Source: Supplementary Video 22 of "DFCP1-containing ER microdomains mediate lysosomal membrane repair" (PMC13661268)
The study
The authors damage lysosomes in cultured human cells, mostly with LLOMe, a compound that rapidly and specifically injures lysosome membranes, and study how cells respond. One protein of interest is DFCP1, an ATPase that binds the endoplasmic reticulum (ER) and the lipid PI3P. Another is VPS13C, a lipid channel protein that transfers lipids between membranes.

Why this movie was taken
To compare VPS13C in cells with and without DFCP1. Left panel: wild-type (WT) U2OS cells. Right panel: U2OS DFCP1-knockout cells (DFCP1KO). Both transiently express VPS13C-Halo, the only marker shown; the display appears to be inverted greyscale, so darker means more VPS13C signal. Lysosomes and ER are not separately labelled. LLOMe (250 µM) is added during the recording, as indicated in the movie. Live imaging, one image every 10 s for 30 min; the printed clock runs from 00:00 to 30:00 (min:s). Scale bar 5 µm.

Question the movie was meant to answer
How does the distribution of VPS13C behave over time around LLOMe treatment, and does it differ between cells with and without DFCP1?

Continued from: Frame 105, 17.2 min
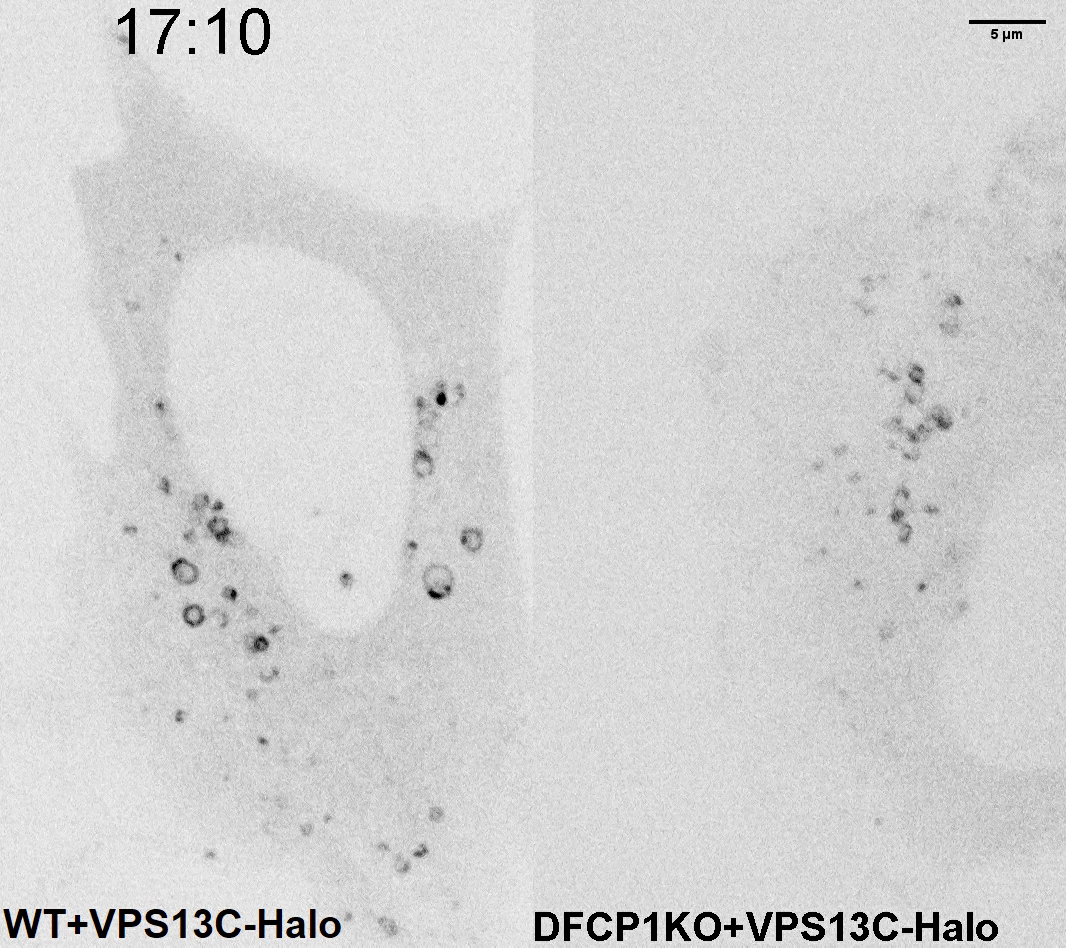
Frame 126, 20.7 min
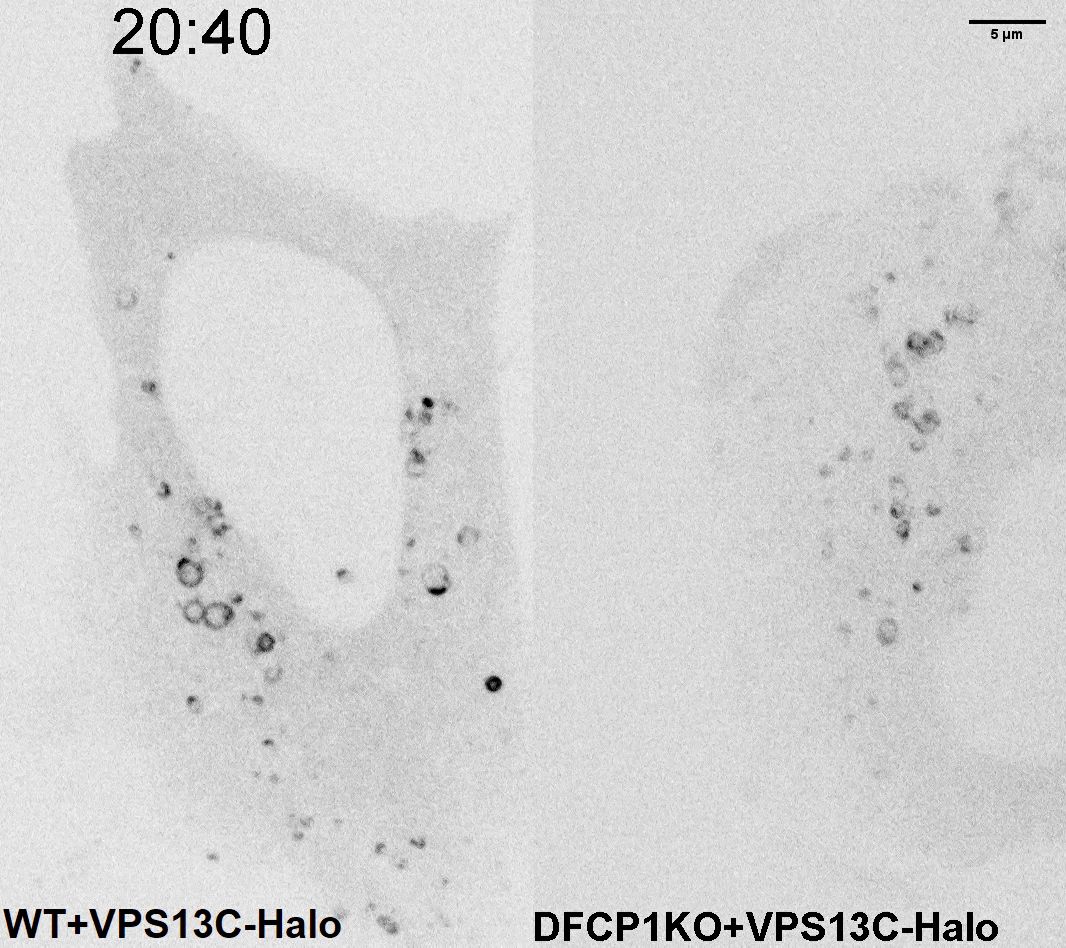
VPS13C keeps loading onto wild-type organelles about 18 minutes after LLOMe, including one far from the perinuclear cluster. This small ring, roughly 1 µm across, comes into view at 17:30 already labelled, so it probably moved into the focal plane. Its VPS13C climbs by about half until 19:30; the ring then jumps 3.4 µm in one 10 s step, as motor-driven organelles do, and gains about another 30% by 20:00, when it is one of the cell's strongest. Signal that doubles on one organelle in under three minutes suggests a local trigger, probably fresh rupture or a new ER contact, rather than a uniform rise in binding. In the cluster, a partial crescent closes into a complete ring by 18:50 and strengthens, while its touching neighbour pales; exchange between them cannot be shown. Across the nucleus, the large ring keeps its dense crescent as a smaller ring nearby fades.

Without DFCP1, total bound VPS13C has reached a plateau rather than falling. A dense one-sided ring at 18:00 joins a group of touching rings whose shared edge is dark at 18:30–19:10, then evens out. These patches approach the wild-type caps in density, so caps form without DFCP1 but seem to last only a minute or two.

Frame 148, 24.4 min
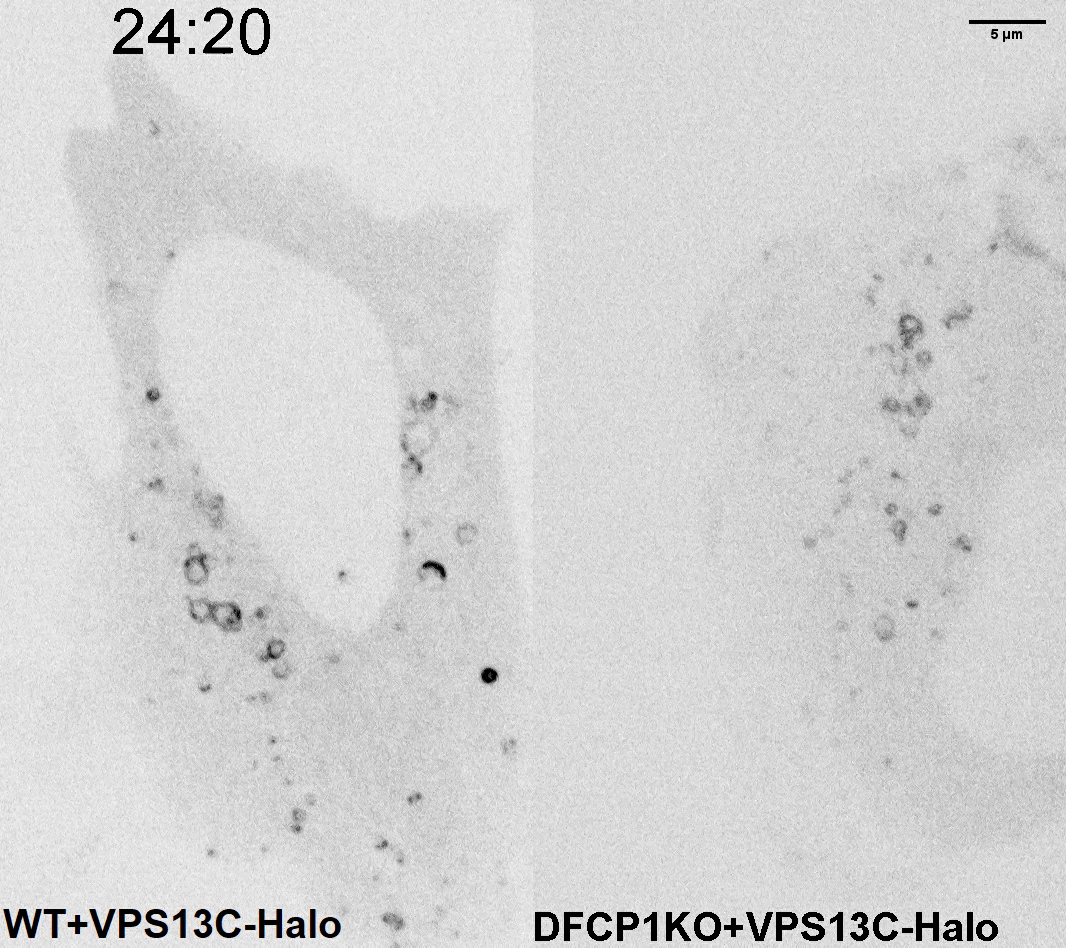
VPS13C now shows that a dense cap can behave as a cohesive domain. On the capped wild-type organelle, the crescent stays on the side away from the upper cluster until 23:10, faces the nucleus by 23:40 and reaches the opposite pole by 24:20: more than half a turn in about 70 s, while its arc stays near 100° of the rim. A fainter second patch travels round with it, so the whole organelle is probably rotating, perhaps pulled by motors or moving ER, rather than one patch sliding over a still membrane. Before turning, the arc had lengthened from about 70°, so the domain was still growing.

The late-loading ring near the cell edge keeps its very strong label and looks more filled in, so recruitment there lasts over four minutes. Elsewhere VPS13C continues to turn over: the dense punctum beside the nucleus fades after 21:50, and a pale ring about 2 µm across becomes clear below it by 23:10, probably a swollen endolysosome or one entering focus. Two strong cluster rings also weaken.

Without DFCP1, VPS13C stays on rings and puncta near its plateau. One ring carries a dense spot at 21:30 that is gone by 22:20, so enrichment there remains brief.

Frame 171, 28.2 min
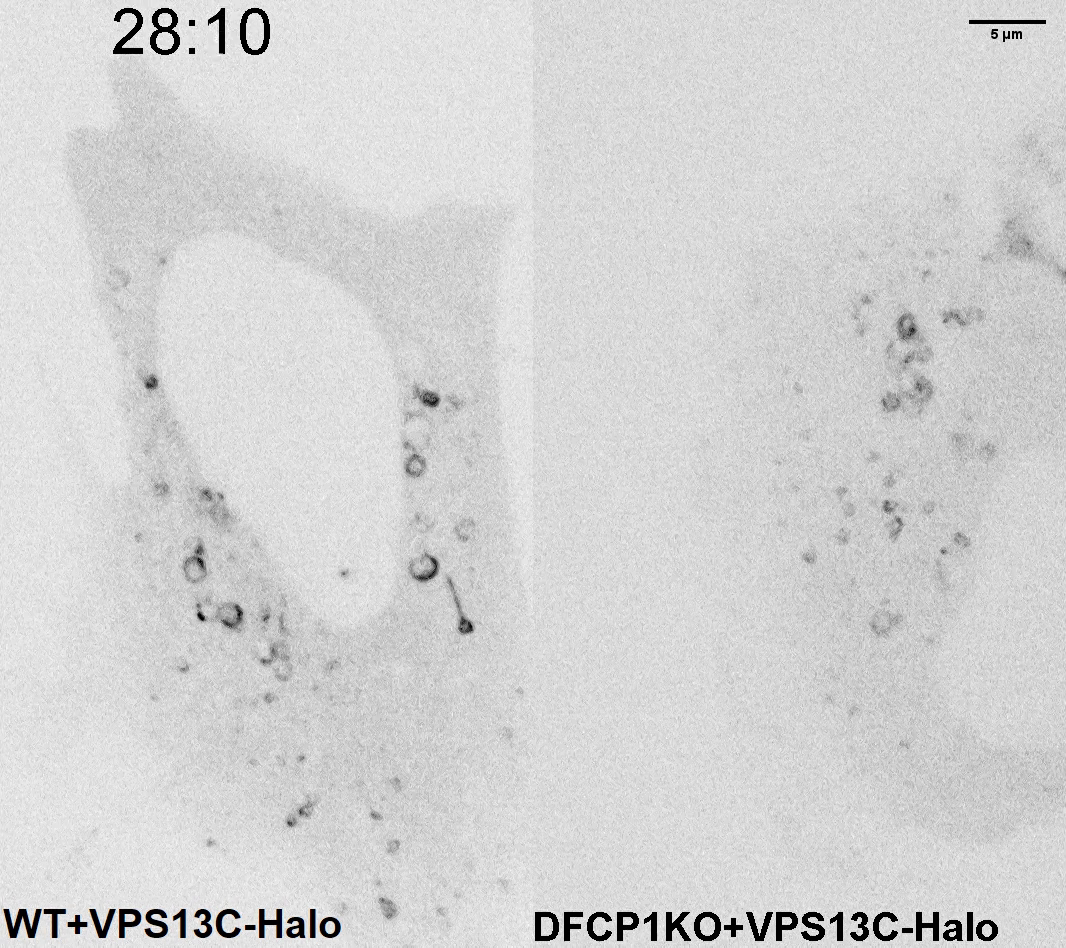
VPS13C now marks an organelle changing shape: the late-loading wild-type organelle near the cell edge sends out a tubule. It stays compact and very strongly labelled until 27:00, then moves inward about 3 µm by 27:30, when a short tail appears. The tubule reaches about 3 µm beyond the body by 28:10. As it grows, the body loses about a third of its VPS13C while body and tubule together keep nearly the same amount, which points to VPS13C spreading along the new membrane rather than being released. From other work, damaged lysosomes can form tubules that motors pull along microtubules to sort membrane (PMC12459091). That is probable here, but VPS13C on an attached ER strand could look similar.

The dense cap completes a full turn by 25:20, then the organelle reverses and turns fully back by 27:10, as if tugged alternately. From 25:50 the rest of the rim loads too, with more total VPS13C than before, and by 27:30 the cap has become a nearly complete ring. Recruitment there widens rather than merely dispersing, unless tilting exposes more membrane.

Without DFCP1, VPS13C remains on clustered rings, slightly below its peak. No straight tubule extends, though an irregular strand about 2–2.5 µm long, possibly a chain of small vesicles, lies beside them; one tubule cannot establish a genotype difference.

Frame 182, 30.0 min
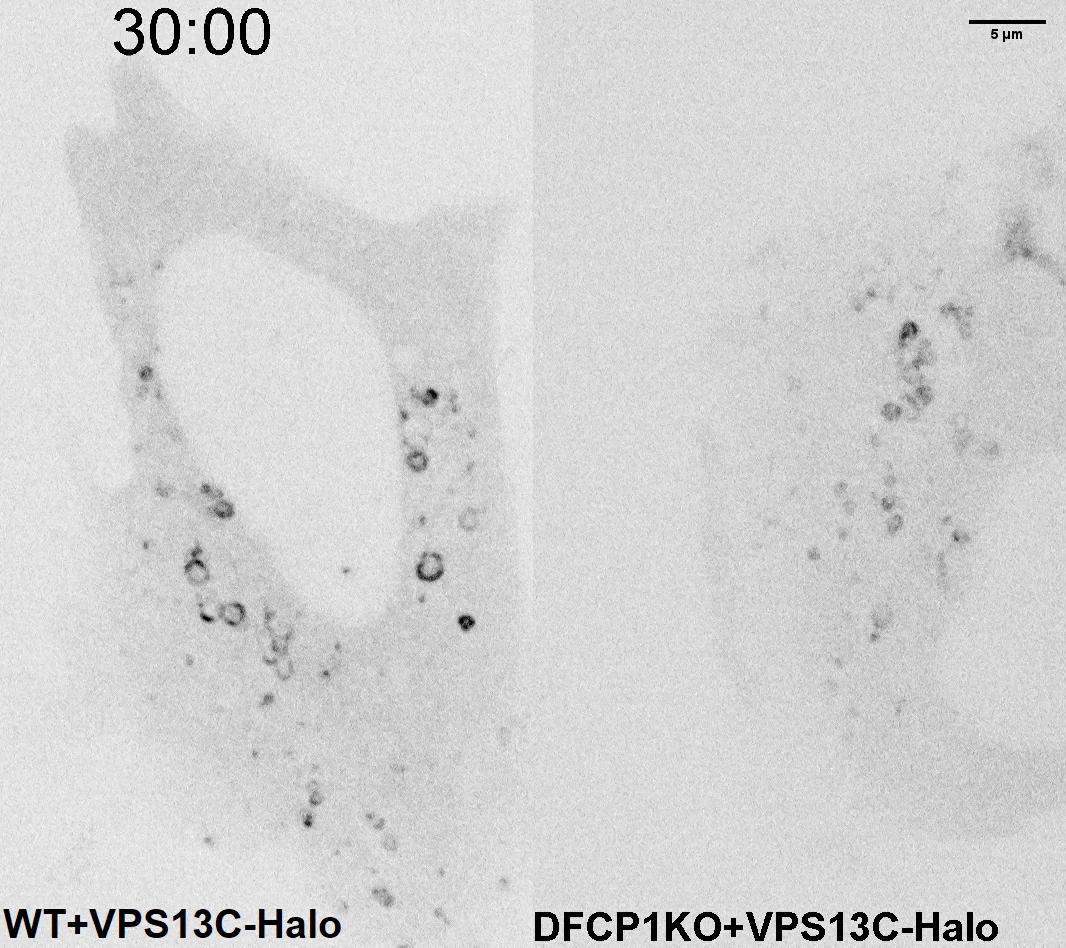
VPS13C follows the wild-type tubule back into its parent organelle. The tubule's tip reaches the large ring at 28:20–28:30; it shortens to roughly 2.5 µm by 28:40, holds until 29:00 and is gone ten seconds later. The body is then densely labelled again, regaining most of what it had lost. That recovery supports VPS13C having spread along continuous membrane and returned with it. No separate fragment is seen, so retraction is likelier than scission, perhaps because motor pulling failed and membrane tension drew the tubule back; contact between tip and ring does not show fusion.

The formerly capped ring is still labelled around most of its rim at 30:00, and a small ring beside the nucleus strengthens from 29:40, so recruitment is still under way.

Without DFCP1, VPS13C also persists, only about a tenth below its peak, and one clustered ring is again dense on one side. About 28 minutes after LLOMe, neither cell has returned to baseline. In other cell lines VPS13C likewise stays on damaged lysosomes for at least 30 min, but in HeLa cells it peaks near 10 min and leaves (PMC12081312). Uneven expression and one cell each prevent a quantitative comparison of genotypes.

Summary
VPS13C bridges the ER, through VAPs, and Rab7-positive endolysosomes, where it can channel lipid. At baseline (00:00–02:00) it is mostly cytoplasmic in both cells, with a minority on puncta and, in the wild-type cell, a few rings. The LLOMe card follows 02:00; at 02:10 nothing is clearly recruited, and a probable focus change dims the knockout cell. From other work, LLOMe must first be polymerized by cathepsin C inside lysosomes. VPS13C then gathers on rings and puncta, probably damaged endolysosomes: from about 02:40–02:50 in the wild-type cell, and from 03:10, passing its baseline by 04:00, in the knockout. By 13:40 the wild-type cell has larger, stronger rings, some with dense caps, rather than more labelled structures; the knockout has about twice as many as at baseline. Bound VPS13C levels off at about 16:30 in the wild type and 18:30 in the knockout. Recruitment is asynchronous: some organelles fade while others load, including one near the wild-type cell edge that becomes intense by 20:00. That organelle extends a tubule from 27:30 and retracts it by 29:10. At 30:00 VPS13C remains on organelles in both cells, probably because damage and repair continue.

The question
After LLOMe, VPS13C shifts partly from the cytoplasm onto rings and puncta and stays there to 30:00 in both cells. DFCP1 is therefore not strictly required for recruitment or persistence; 02:10 against 13:40, 20:40 and 30:00 shows this. The knockout signal is fainter in absolute terms and rises about a minute later, but against each cell's own baseline it grows at least as much: roughly three- to fourfold in the wild type and five- to ninefold in the knockout, depending on the detection threshold. Dense one-sided rings also form in the knockout (16:30, 18:00–19:10), though they look briefer. The movie answers the question partly. The redistribution is clear, and nothing suggests weaker recruitment without DFCP1, but a difference in amount, timing or cap lifetime is not established, because the knockout cell starts with a fainter pool, only one main cell per genotype is compared, focus shifts, the darkest wild-type structures saturate the display, and lysosomes are unlabelled.

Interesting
First, VPS13C forms dense caps on some rings. One turns fully round between 23:20 and 25:20, turns back by 27:10, and meanwhile fills to a nearly complete ring. A fainter patch moves with it during the first turn, so the organelle itself probably rotates. In a companion recording from this study, VPS13C patches partly overlap DFCP1 patches that come and go while a VPS13C ring remains. The caps and the turning are clear; whether caps are ER contacts or membrane domains is not. VPS13C with ER, LAMP1 and PI3P or PI4P markers in 3D would test this, and counting cap lifetimes in many cells would show whether DFCP1 prolongs them.

Second, the late-loading organelle extends a tubule of about 3 µm that retracts without visible scission, with little net loss of VPS13C while it grows. VPS13C may coat a lysosomal tubule, but an attached ER strand is possible and this is one event. LAMP1 and ER co-imaging, plus nocodazole, would separate these.

Third, organelles load VPS13C many minutes apart, and some rings appear enlarged. Repeated rupture or uneven LLOMe processing could explain the timing, and swelling, fusion or lipid delivery the size; membrane stretch alone can recruit VPS13C (PMC13328759), so swelling might also drive loading. The asynchrony is fairly sure, the enlargement less so. Galectin-3 and pH reporters would link loading to damage; transfer-defective VPS13C would test lipid delivery.

